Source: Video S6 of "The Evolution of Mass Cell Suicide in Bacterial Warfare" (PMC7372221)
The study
The authors grow Escherichia coli strains carrying colicin (protein toxin) plasmids next to each other and follow the fate of individual cells. Colicin E2 producers can release their toxin by lysing themselves with a dedicated lysis protein. The competitor makes colicin E8, a toxin that damages DNA.

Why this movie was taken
It extends thin-layer assays to a dense, multilayer colony. The focal strain (BZB1011 ColE2 gfp) makes GFP constitutively (green, cell biomass). Propidium iodide in the agar (magenta) enters cells with a permeabilised membrane and binds DNA; the authors use it as their marker of self-lysis. The colicin E8 colony is just outside the field, at bottom left according to the caption. 3D-rendered Airyscan confocal stacks, 37°C; clock printed 00:00 to 08:00 h. The caption gives 30 min between frames, the methods 1 h between stacks. From the frames, left appears to show both channels and right magenta only; the viewing angle differs between first and last frames. No scale bar in the frames shown.

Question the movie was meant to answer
In a dense colony facing this competitor, does the green and magenta signal change over time, and if so where and how much?

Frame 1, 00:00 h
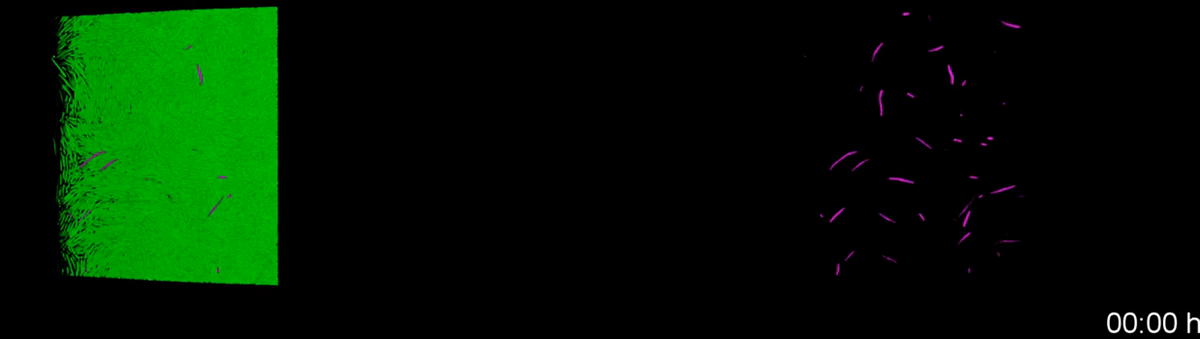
The system is a dense, multilayered colony of E. coli that carry the colicin E2 plasmid. In this plasmid family, LexA normally represses both the toxin gene and the lysis gene. DNA damage triggers the SOS response and lifts that repression, so a cell fills with colicin, then its lysis protein permeabilises the envelope and the toxin escapes at the cost of the producer's life. Colicin E8 from the neighbouring colony is a DNase, so it could itself supply the damage that triggers this. The experiment asks whether E8 drives lysis in a packed population, and whether lysis concentrates on the side facing the competitor.

At 00:00 the colony is overwhelmingly intact: GFP-filled cells form a near-continuous mass, loosening into individually visible rods only at the free margin, which probably faces the competitor. Only a few dozen cells or fragments have taken up propidium iodide. They lie scattered through the colony with no front at the margin, and more appear in the propidium-only view, so many are probably buried beneath GFP-positive neighbours. Several are long, consistent with SOS-blocked division before lysis. This pattern fits sporadic, spontaneous self-lysis, known from other colicin producers, although early E8 exposure or unrelated death cannot be excluded from one frame.

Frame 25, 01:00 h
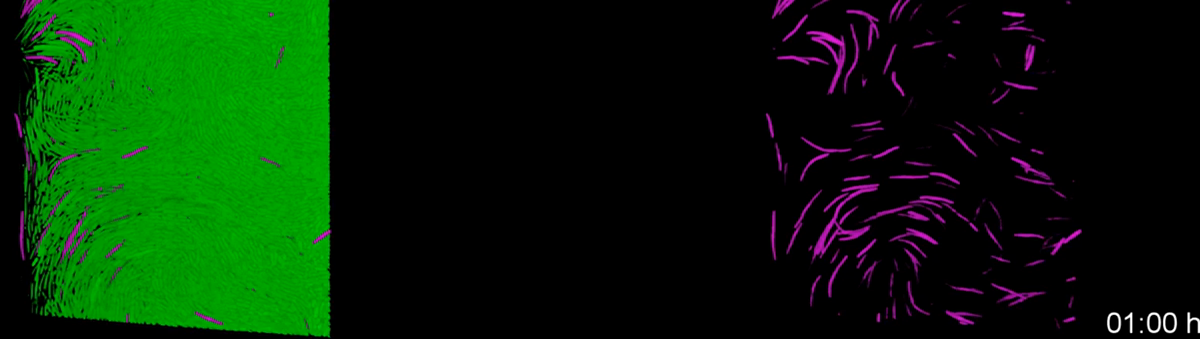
Lysis is now rising well above the scattered background. Propidium iodide-positive cells go from about thirty to about a hundred, faster than the slight enlargement of the view could explain. The rise is patchy: by 00:30 a cluster has formed a short way behind the free margin, and by 01:00 it has grown, a second group has appeared further along that side, and a few stained cells lie at the very edge. Cells deeper in the colony also lyse, but more sparsely.

This bias suggests that colicin E8 diffusing in is damaging DNA and triggering SOS-driven lysis. Direct permeabilisation by E8 is a weaker explanation: in a companion movie, single-layer cells without the colicin plasmid filamented under E8 supernatant but took up almost no dye in four hours. Many stained cells here are long, as expected if SOS blocked division first. They lie in arcs because packed, growing rods align with their neighbours.

Most stained cells show only in the propidium-only view, so they are probably buried. The GFP mass stays continuous, so the losses are still a small minority.

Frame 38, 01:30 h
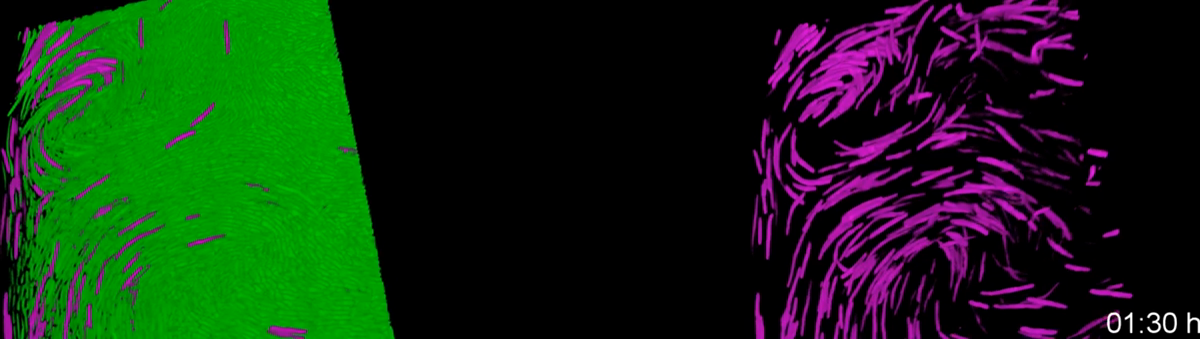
Lysis has become a mass response on the side probably facing the competitor. Propidium iodide-positive cells rise sharply, by roughly twofold or more. The clusters behind the free margin have spread into a broad, nearly continuous zone, and many more stained cells line the edge itself. Turning the view cannot explain this, because the count jumps with the new stack. Far from the margin, stained cells remain sparser, so the gradient is now clearer than at 01:00.

This strengthens the case for incoming E8: diffusing DNase would push many cells through SOS at about the same time, and lysis would follow once enough colicin and lysis protein had accumulated. Released E2 could add to this, since autoinduction has been reported in E2 producers even though their immunity protein limits the damage.

Stained cells trace curved files, as if dying in place among aligned neighbours. GFP biomass remains continuous, so buried losses are still covered by intact cells.

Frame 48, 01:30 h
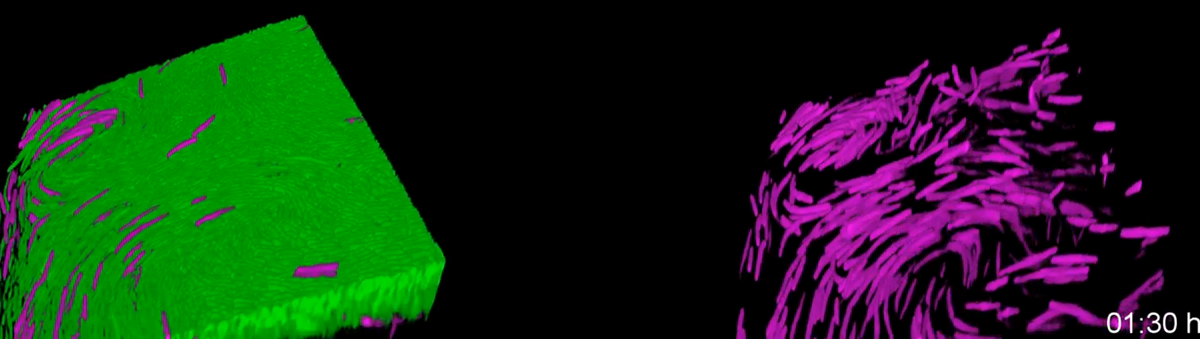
The colony has not moved on biologically: the clock stays at 01:30, and the same propidium iodide-positive cells persist while the view tilts. The denser look of the stained population comes from foreshortening, not from new lysis.

The tilt does add depth. The GFP-filled cells form a slab several cell layers thick, and its newly exposed side, away from the margin, is almost continuous GFP. Stained cells slide past one another as the angle changes, closing the small gap in the whorl near the margin, so they lie at different depths. A few also emerge beneath the slab's lower edge. This supports the earlier inference that many lysed cells are buried under intact neighbours.

Lysis is therefore not confined to the visible face. Diffusing E8 probably reaches several layers, although the tilt alone cannot show whether those cells lysed themselves or were killed directly.

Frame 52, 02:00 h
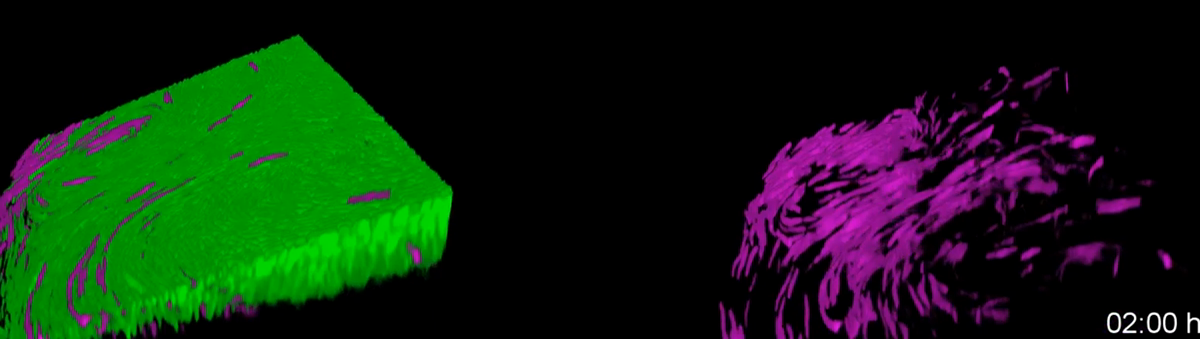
Staining does not expand with the new 02:00 stack; it becomes more concentrated near the margin probably facing the competitor. There, propidium iodide-positive cells pack into a tighter, dimmer mass that covers about the same area as before. Deeper in the colony, stained area falls by about 60%, and the cells that remain look fainter and more fragmented.

So steep a loss within 30 min is unlikely to be biological. In a companion single-layer movie, lysed cells keep most of their stain for two hours, although nuclease-cut or leaked DNA could bind less dye here. Dimmer acquisition, shallower imaging of buried cells or a shifted field probably contributes. The contrast between margin and interior is therefore sharper, but this stack shows neither further lysis nor an advance of the front.

Many surface cells that lysed earlier persist as rod-shaped remains among GFP-filled neighbours, and they shift together away from the margin. Growth could be pushing them, but stage drift is equally possible. One stained cell low in the cut side of the imaged block, far from the margin, directly confirms occasional deep death, while GFP biomass there stays continuous.

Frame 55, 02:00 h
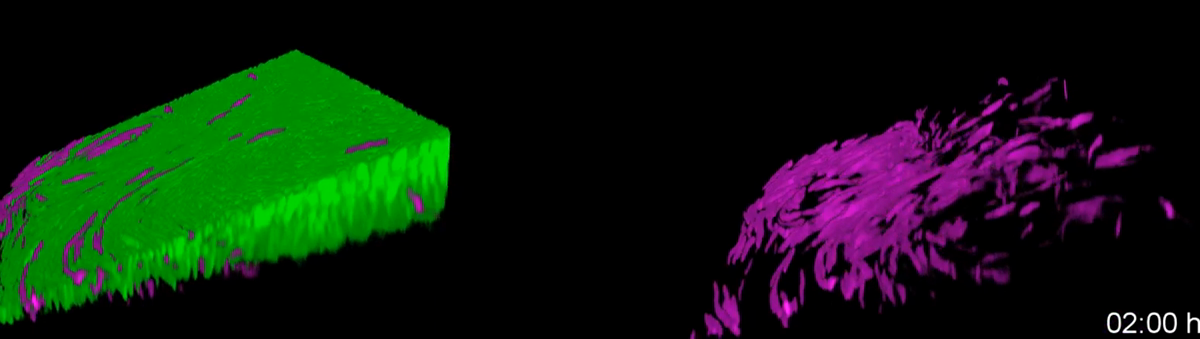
The colony has not moved on: the clock still reads 02:00, and the same propidium iodide-positive cells persist while the view tilts lower. The stained population packs more tightly only because cells at different depths now overlap, so this is not new lysis.

The lower angle adds depth to the gradient. Toward the margin probably facing the competitor, stained cells show along the cut side and below its lower GFP edge. Further back, that side is nearly unbroken GFP with the one stained cell already noted. Permeabilised cells near the front therefore lie at several depths, as expected if E8 diffuses through the packed cells as well as over their surface, though this view cannot separate self-lysis from direct killing.

GFP fades toward the base, probably through optical loss with depth, so stained cells lying below it need not mean that basal cells lost their GFP. The upright streaks are probably axial blur, which makes my earlier "several cell layers" an uncertain count.

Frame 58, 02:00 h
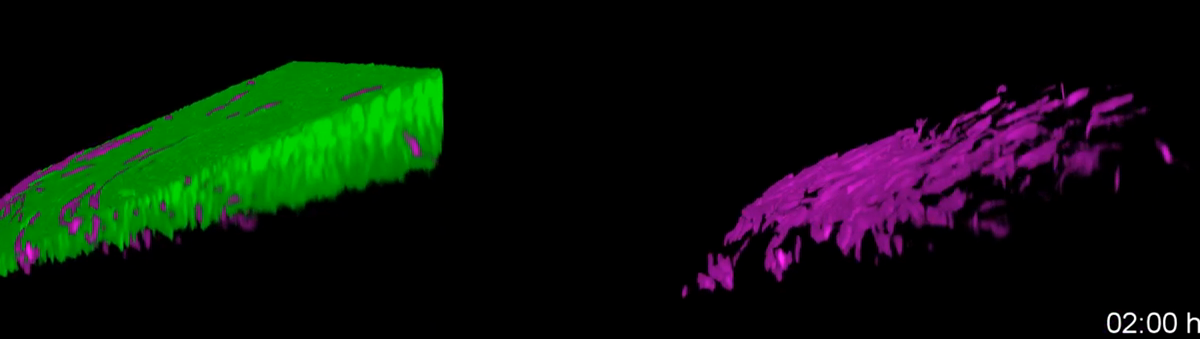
The colony has not changed: the clock still reads 02:00, and the same propidium iodide-positive cells keep their relative places as the view drops closer to edge-on. The apparent merging of stained cells into one mass is overlap along the line of sight, so it adds nothing to the estimate of lysis.

The shallow angle does show the colony's profile. The GFP layer looks thinner toward the margin probably facing the competitor, where stained cells crowd both the surface and the cut side. A thinner edge would leave fewer cell layers for E8 to cross, which may help explain why permeabilised cells there occur at several depths; GFP loss from lysed cells or perspective could also thin it. Farther back, the thicker layer is still almost unbroken GFP around the one deep stained cell, so most producers there keep their contents, probably because little E8 has reached them.

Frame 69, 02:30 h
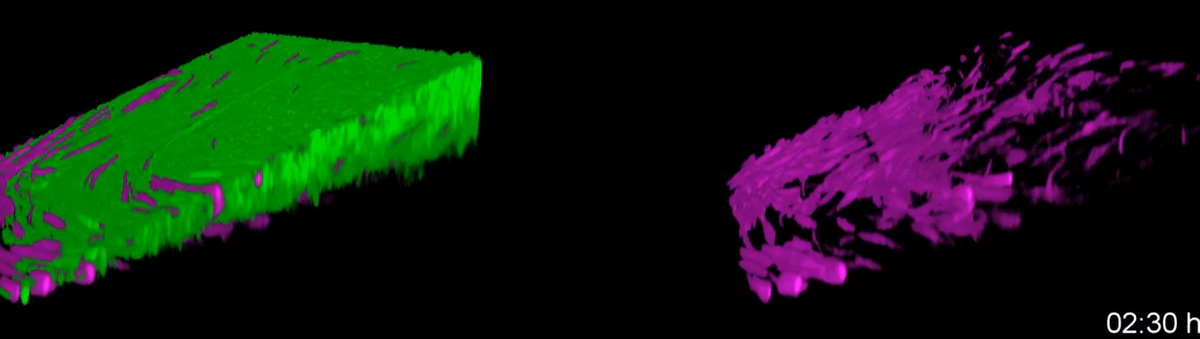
Lysis now visibly breaks up the GFP surface near the margin probably facing the competitor. With the new 02:30 stack, propidium iodide-positive cells appear among the surface rods there and along the nearby cut side. Several are bright and look thicker and longer than earlier ones, perhaps SOS-blocked filaments or swollen cells, though their closeness to the viewer and axial blur exaggerate width. Stained cells remain patchy, with a sparse gap between the main mass and the group nearest the corner, so neighbours do not all succumb together.

Farther back, stained cells also become more numerous, beyond what the small change of view at the new stack explains. Lysis may be spreading inward as E8 penetrates, with released E2 possibly contributing. The gain is modest beside the deep staining that disappeared at 02:00, however, so it could partly be buried stained cells becoming visible again. The deep stained cell is no longer recognisable in its old place, so cells or the field may have shifted. GFP biomass there stays nearly continuous.

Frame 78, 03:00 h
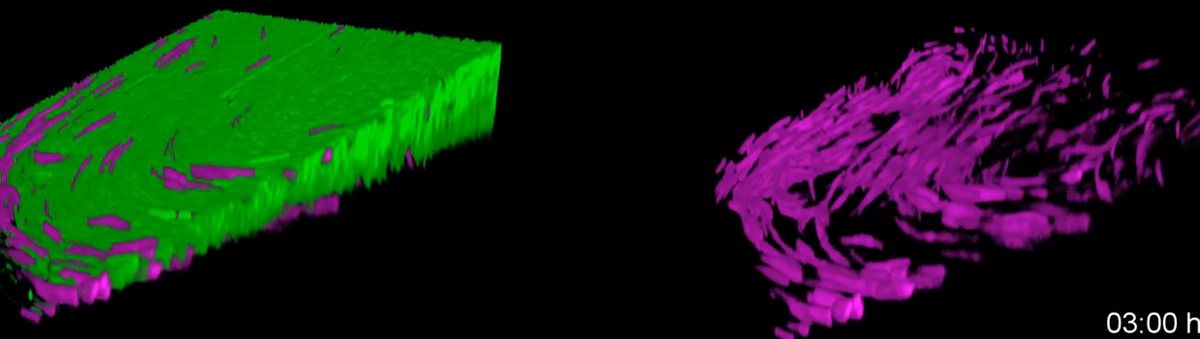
Lysis is now filling in patches at the margin that had been spared. With the 03:00 stack, curved files of propidium iodide-positive cells bridge the sparse gap noted at 02:30, and the group nearest the corner has grown. Stained rods there lie beyond and below the continuous GFP, among only small GFP fragments. Neighbours that outlasted the first wave have therefore probably lysed too, after slower SOS induction or later E8 exposure, though movement of stained cells could contribute.

The rise is not uniform. The main stained mass opens into separate files as the new stack appears, before much further tilt, so dead cells may be shifting apart, losing dye-accessible DNA, or rendered with less blur.

The larger gain is farther back: stained area in the half away from the margin rises by about a third in the propidium-only view, against a few percent in the margin half. Stained cells under the cut side also reach farther from the margin, and one appears low in its GFP wall. Buried lysis is probably spreading inward, although a shift of cells away from the margin could account for part of it. The GFP surface there stays nearly continuous, so most visible producers still keep their contents.

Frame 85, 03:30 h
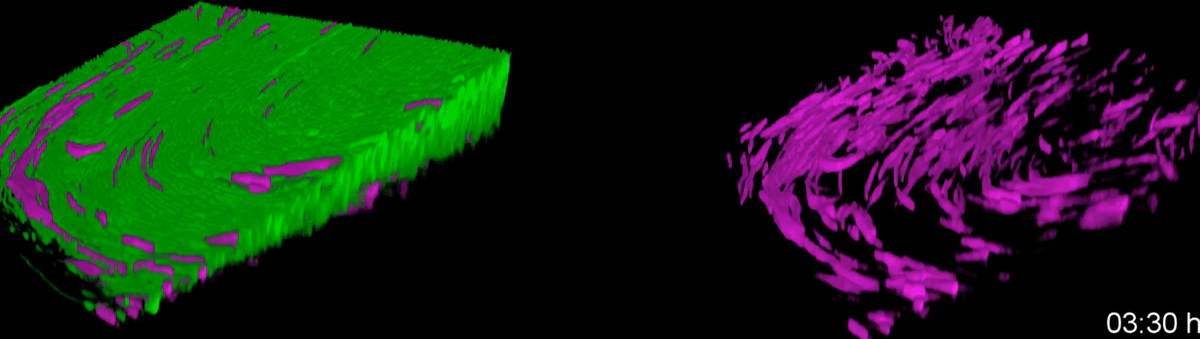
The lysis wave at the margin probably facing the competitor appears to be levelling off. With the 03:30 stack, propidium iodide-positive cells do not clearly increase there: the stained mass becomes crisper and more open, and the corner group thins. Perhaps most susceptible cells there have already lysed while older remains lose stainable DNA, though less blur or a shifted field could look the same.

The curved files keep their general arrangement but sit farther from the corner, as do stained cells on the surface and below the cut side. Beyond them lies a wider, almost GFP-free strip with only thin GFP threads. Edge cells may have lost their GFP, or the neighbouring colony may be pushing, but stage drift could also move everything together.

Some of the inward spread I inferred at 02:30 and 03:00 may therefore be displacement. Farther back, a few more stained cells appear, but GFP remains nearly continuous, so most producers there are still intact.

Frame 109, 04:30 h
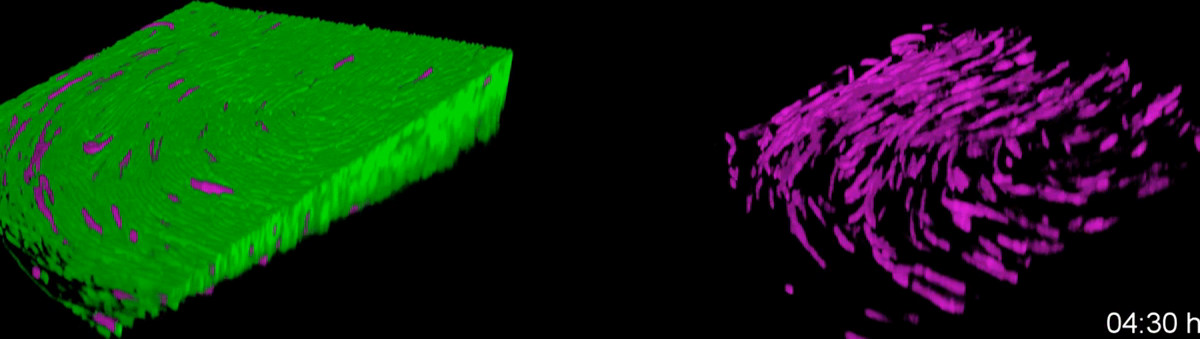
The colony is now losing stained remains from its surface and near corner, while permeabilised cells persist underneath. Through 04:00 and 04:30 the broad propidium iodide band behind the margin breaks into short pieces, and the corner group almost disappears. One stained body in the surface whorl stays recognisable but shrinks. Dead cells are probably disintegrating as their DNA is degraded or disperses, although intact neighbours could also be growing over them, and GFP now fills much of the old band.

Buried staining dips at 04:00, then recovers by 04:30 as many separate, aligned rods, including some in formerly open spaces behind the corner. Some probably represent new lysis, but displacement or changed imaging could explain part of it. The levelling-off I noted at 03:30 therefore fits the edge better than the buried layers.

Loose GFP rods persist at the thinned edge, and GFP stays nearly continuous farther back. Many producers evidently survive, though E8 immunity, low exposure and regrowth cannot be distinguished here.

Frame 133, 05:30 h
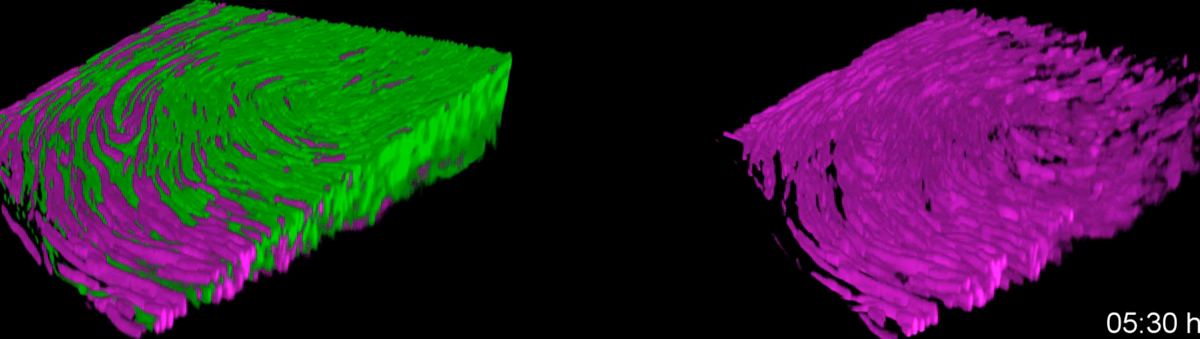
The colony enters a second, much larger wave of lysis. With the viewpoint fixed, separate propidium iodide-positive rods become a dense mass by 05:00 and a nearly confluent one by 05:30, thinning only far from the margin probably facing E8. Across the visible block, the stained share rises from about 4% at 04:30 to 13% at 05:00 and 32% at 05:30. Display gain could exaggerate this, but whole stained rods also replace GFP-filled cells across the margin-side surface, first in patches, then in broad curved files reaching into the whorl. Permeabilisation therefore does advance inward.

Staining extends much farther in the propidium-only view than on the surface and appears along the base of the cut side, so buried cells have probably lysed beneath a GFP-positive surface. E8 arriving through the agar could explain this, though the dye also comes from there. Accumulating E8, with autoinduction by released E2, may be driving late SOS-dependent lysis.

The levelling-off at 03:30 was thus a lull, not exhaustion of susceptible cells, and many "survivors" at 04:30 were only delayed.

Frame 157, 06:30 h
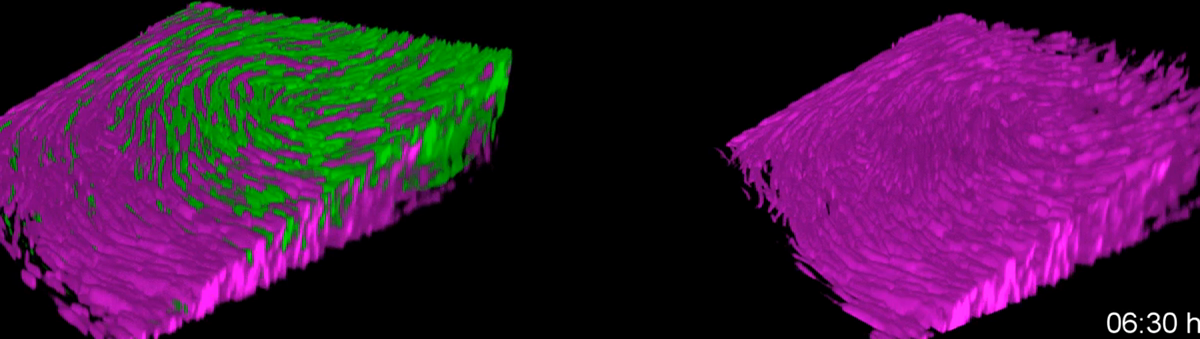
The second lysis wave now sweeps through the colony. By 06:00 propidium iodide-positive files have replaced most GFP-filled cells on the margin-side surface, leaving thin GFP strands; by 06:30 they run through the whorl and break up the GFP beyond it. Stained cells now make up about 62% of the visible block, double the share at 05:30. The whorl stays roughly in place as staining passes through, so permeabilisation is advancing, and displacement of dead cells cannot be the main cause.

The cut side supports the earlier inference of buried lysis. Staining that was mainly basal away from the corner now occupies nearly the full height near the margin, and farther back it rises beneath remaining GFP. Buried cells there probably succumb before surface cells.

Lysed cells probably leak GFP as dye enters, although bright propidium staining could mask some residual GFP. Accumulating E8 could sustain this advance, and the growing mass of lysed producers may add E2 that induces neighbours. GFP-filled cells still dominate the far corner, so a gradient persists.

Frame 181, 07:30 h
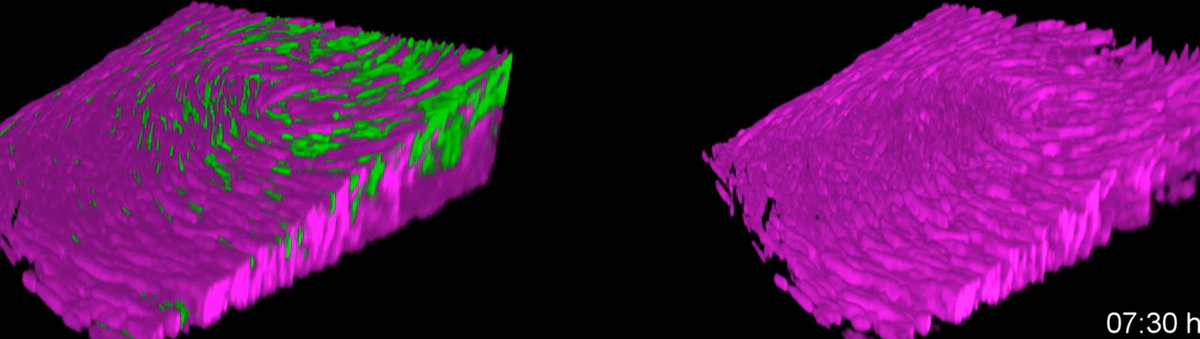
The second lysis wave has now crossed most of the imaged colony, leaving GFP-filled cells as a shrinking minority, about 17% of the visible block. In the whorl, GFP files break into short pieces by 07:00 and scattered fragments by 07:30, while propidium iodide-positive cells keep the same curved alignment, so producers are being permeabilised largely in place. The far region, still mostly GFP at 06:30, splits into islands.

At the far corner, stained cells fill in the ragged base of the cut side and form a solid layer beneath a GFP cap by 07:30. Fading of GFP with depth cannot create that new dye signal, which strengthens the case for lysis of buried cells first. E8 and the dye may both come up through the agar, so dye access could contribute.

The margin gains bulky stained bodies by 07:00, then changes little, so it is probably near saturation; swelling, drift or display gain could add to its bulk. E8 plus E2 from lysed neighbours may drive the late SOS response.

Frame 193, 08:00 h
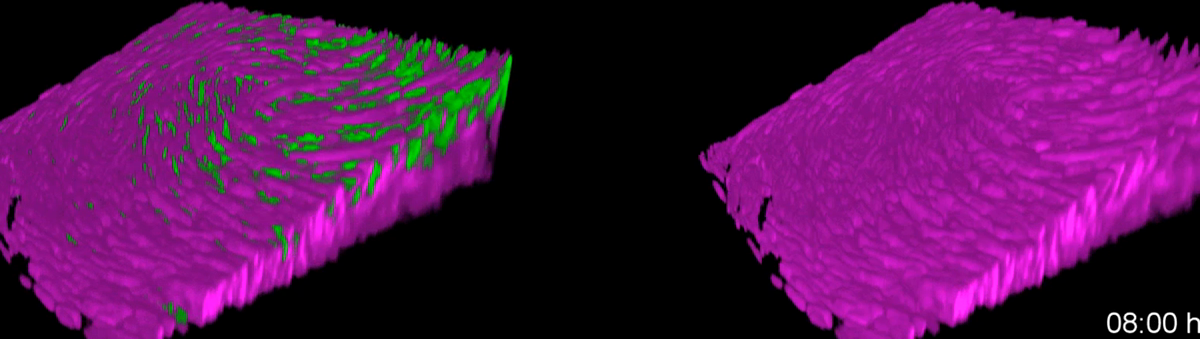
The second lysis wave is still spreading through the last GFP-rich region, farthest from the margin probably facing E8. Surface GFP islands there narrow and split. Along the cut side their lower ends retreat upward, while propidium iodide staining closes gaps near the base and at the back edge. Continued permeabilisation from below fits this best, although dye spreading through the agar could contribute.

The margin is almost fully stained and barely changes, but GFP slivers in the whorl still dwindle, losing roughly a quarter of their share within 30 min, as in the far region. Those left may be slow-responding producers, or lysed cells retaining GFP, so survival cannot be assumed. Stained cells also look more even and less distinct, perhaps as released DNA spreads, though altered display could do this.

Over eight hours, then, sparse staining becomes nearly colony-wide, strongest first near the margin, then inward and apparently upward. That fits mass self-lysis driven by E8, perhaps amplified by E2. Direct killing is the weaker reading, because plasmid-free cells under E8 barely stain in a companion movie, but that test lasted only four hours in a single layer.

